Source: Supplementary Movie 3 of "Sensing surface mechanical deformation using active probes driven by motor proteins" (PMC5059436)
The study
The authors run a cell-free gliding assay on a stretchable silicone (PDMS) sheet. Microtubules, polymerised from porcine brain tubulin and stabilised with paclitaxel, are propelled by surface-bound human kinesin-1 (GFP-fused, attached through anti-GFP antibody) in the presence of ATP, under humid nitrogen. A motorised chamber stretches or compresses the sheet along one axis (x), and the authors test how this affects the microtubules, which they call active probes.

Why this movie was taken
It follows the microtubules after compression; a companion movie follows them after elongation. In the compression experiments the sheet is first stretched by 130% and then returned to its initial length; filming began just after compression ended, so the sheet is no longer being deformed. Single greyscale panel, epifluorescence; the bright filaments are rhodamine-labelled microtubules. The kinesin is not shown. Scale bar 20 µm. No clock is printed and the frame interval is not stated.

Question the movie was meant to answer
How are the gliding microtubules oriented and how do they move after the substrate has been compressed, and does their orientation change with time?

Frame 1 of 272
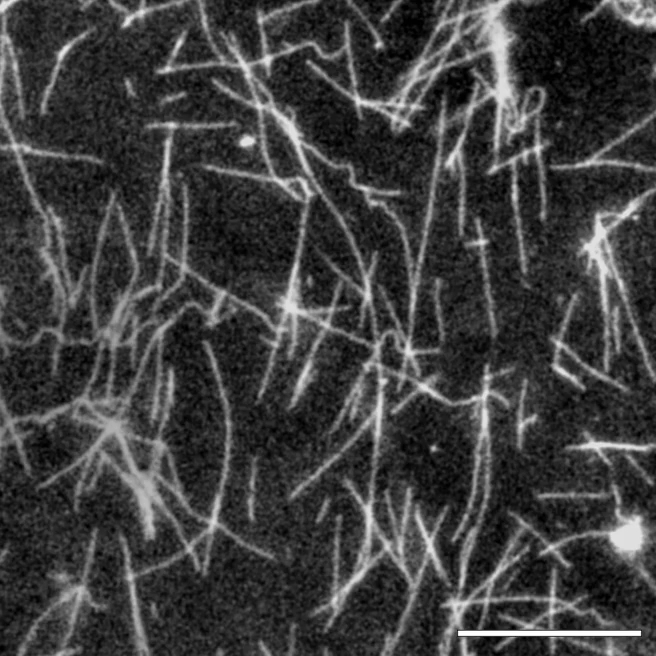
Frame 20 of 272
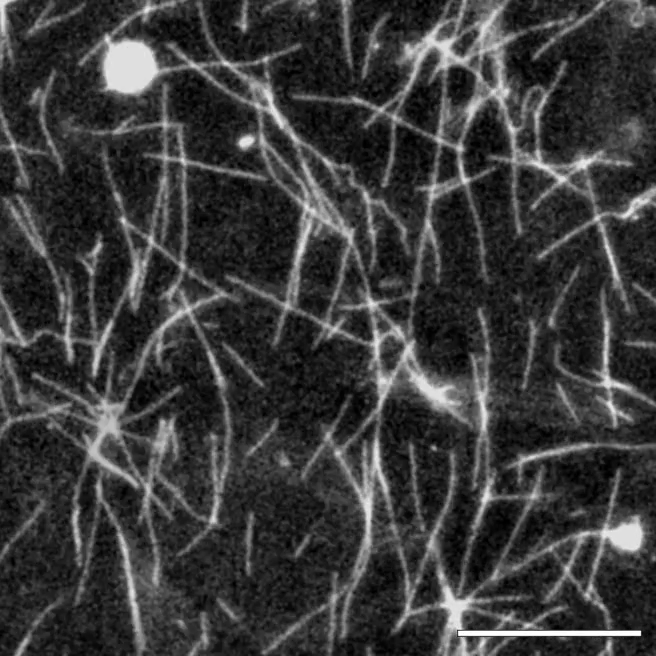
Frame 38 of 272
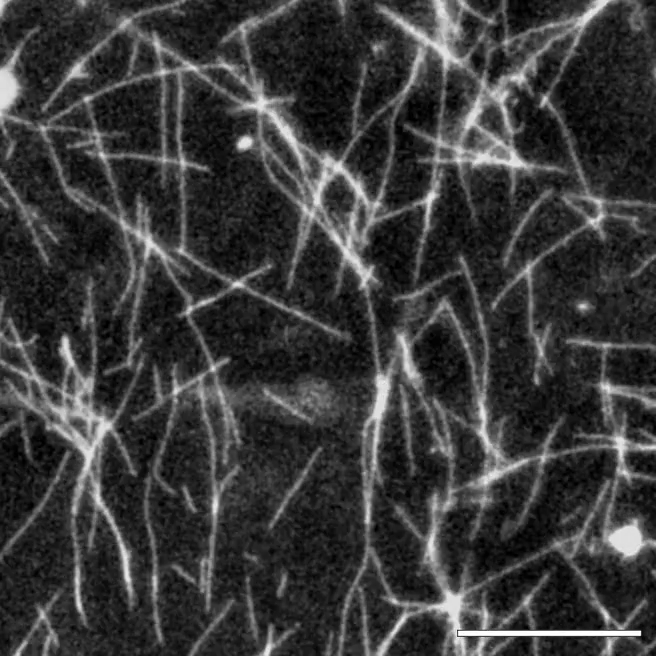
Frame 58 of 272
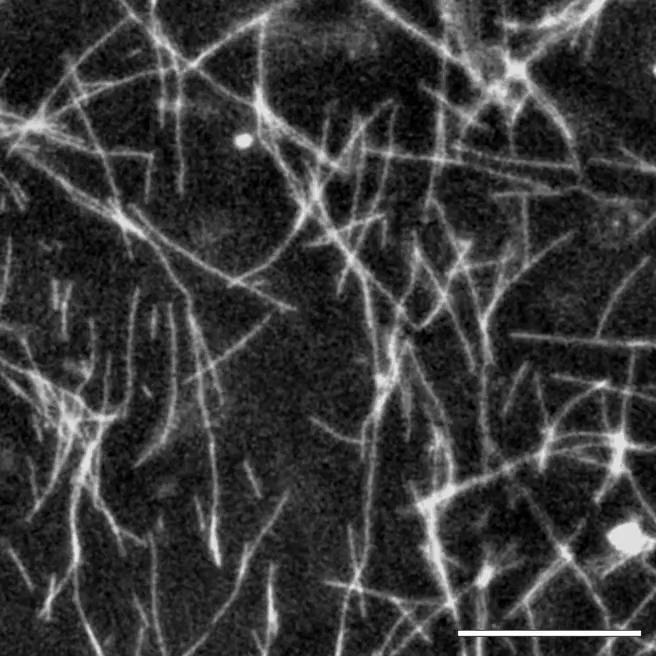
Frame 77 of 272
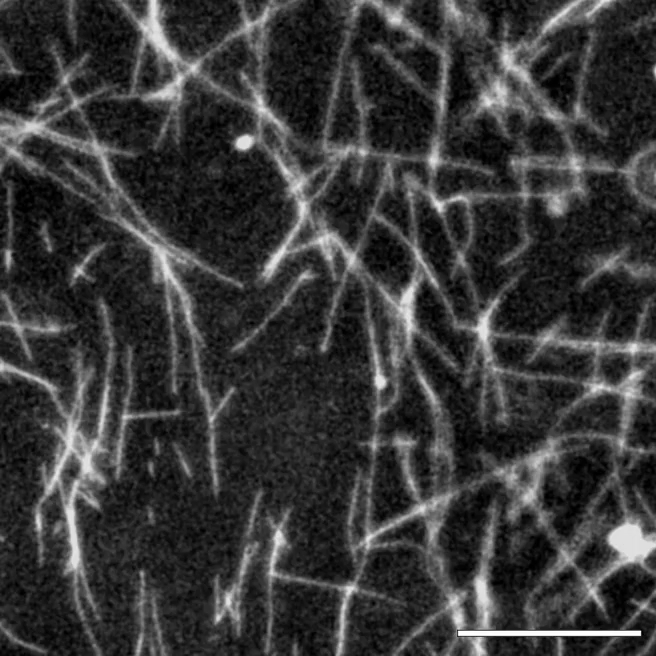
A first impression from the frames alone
The first kinks behave like a fixed track that filaments slide through, not like elastic buckles springing straight. The notes read the early waves as elastic buckles or temporary pinning. In the close-ups the zigzag corners stay in nearly the same place from frame 1 to about frame 31. Over the same frames the free ends beyond them change: a crosswise tail at frames 1-8 gives way to one or two tips pointing steeply down at frames 16-31. Filaments elsewhere glide several micrometres in that time. If the corners hold while filament passes, the buckle is erased by the rear leaving it, and the front has already taken a new heading. That is a direct route from compression buckling to reorientation: the shape made by compression becomes a motor-held path, and the exit direction depends on where the tip sat. The fixed corners and changing ends are seen; that one filament passes through is inference, because two filaments overlap there. The later arched filament (frames 138-167) appears to show the same behaviour without fresh compression.

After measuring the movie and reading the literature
Buckled microtubules glide out along their own bends
In two of five bent microtubules examined, the bend clearly stayed in place while the filament slid out through it, as gliding filaments ordinarily do, but in the kinked one first pointed out, the sharpest corner flattened before the visible rear reached it and the supposed new tips are trailing ends.

What speaks against the finding comes first. The corners of this zigzag do not hold to frame 31. Its contour-to-chord ratio falls from 1.07-1.15 at frame 1 to 1.03-1.05 at frame 30, and the upper corner vanishes between frames 25 and 30 while the visible rear is still beyond it. A second filament reaches that corner then, so true straightening and optical overlap cannot be separated. The ends were also misread. The crosswise tail is a separate short microtubule that glides away to the right. The downward ends are rears: both arms shorten toward the zigzag, one belonging to a filament that came up from below. The front is hidden, so the claim that the last buckle segment sets a new heading has no support here. The decisive test, marks on the filament moving through the corners, cannot be run on uniformly labelled filaments.

What is there: through frame 20, and for the upper corner frame 25, the corners stay within about 1.5 px (0.16 um), similar to drift. Over frames 15-38 the lower-right end retreats 59 px (6.5 um) along the same line.

Is this general? I examined five bent real filaments, picked because they were bent. Two are clean: a loop whose rear retreats through an S-bend that stays on its line, and the later arch, whose rear retreats 1.42 um per exposure while the contour ratio stays at 1.09-1.11. One, in the elongation movie, is mostly consistent, but its kink softens and shifts by up to 3.7 px, against 3-5 px of local drift. A left-edge wave is inconclusive. The zigzag itself ends against the claim. A newcomer also ignored the zigzag's first corner and went straight on, so the path is not a track for others.

The best reading is ordinary gliding: motors hold a filament sideways, its body follows its own contour, and the bend goes when the rear passes. That is inferred from retreating rears and stationary bends. That compression made these bends is also inferred, since filming began afterwards.

The source paper already contains this in its simulation: the apex stays while the tail passes, and bending energy holds a plateau before dropping. Its text says experimental confirmation was difficult, and the other main figures and the supplementary pages opened show no tracked buckled filament. Inoue 2015 reported that buckled microtubules straighten once ATP lets them glide, and following the leading tip is established. Little is left as new: a measurement of bend-holding in two real filaments.

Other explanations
1. Elastic springing straight. Against: loop and arch keep their shape while the rear passes. For: early softening and loss of the zigzag's upper corner; early softening of the elongation kink. Dominant in general about 10%; contributing to the zigzag's loss about 55%.
2. The zigzag's straightening at f30 is only apparent: the second filament took a straighter line over a dim remnant, or the corner belonged to a filament whose rear had passed. For: bright overlay at that time. Against: no residual corner visible. About 40%, overlapping with rival 1.
3. Rigid transport or stage drift. Excluded for the main movie: drift no more than about 2 px against 59 px retreat.
4. Immobile zigzag with unrelated filaments passing. Explains the crosswise tail, not the retreat of the right arm. About 5%.
5. Shortening by breakage or depolymerisation. Not directly tested on these filaments; unlikely because microtubules are taxol-stabilised and neighbours glide. Under 5%.

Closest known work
Nearest: PMC4657045 (Inoue 2015; opened). Buckled microtubules on PDMS given ATP glided, soon became straight and lost their buckling (its Fig. S7, not seen). Same system and outcome; in the passages read, whether the bends stay fixed meanwhile is not described. 
PMC5059436 (source; opened): same stationary bend in simulation (Fig. 5, Movie 4), not a real filament and not described in these terms. 
PMC8866476 (opened): gliding microtubules follow the trajectories of their leading tips; conformation 'freezes' once the tip binds a motor. Same principle, no compression buckle. 
PMC9719553 (opened): smoothly gliding microtubules can be highly curved, with curvature set by the advancing tip; pinned ones detach and straighten. No substrate strain.
Left as new: only a measurement of bend-holding in two real filaments of this movie. Other search hits were not closer.

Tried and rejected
Automatic rear finding with one threshold failed at faint gaps in the arch and on a wrongly traced left-edge wave. The arch was redone with a wider band; the wave was retried with a hand-drawn path and stays inconclusive, rms 3.0-4.5 px. Global zigzag and elongation rear slopes in a check are not used (end-of-path saturation, crossing filament). Bright-blob drift is unusable (saturated, clipped crop); the small dot was used. Strip profiles in a check are contaminated after frame 11. Speckle tracking could not be run: filaments are uniformly labelled. The loop's right limb belongs to another filament leaving upper right, so it is not counted as the loop's rear.

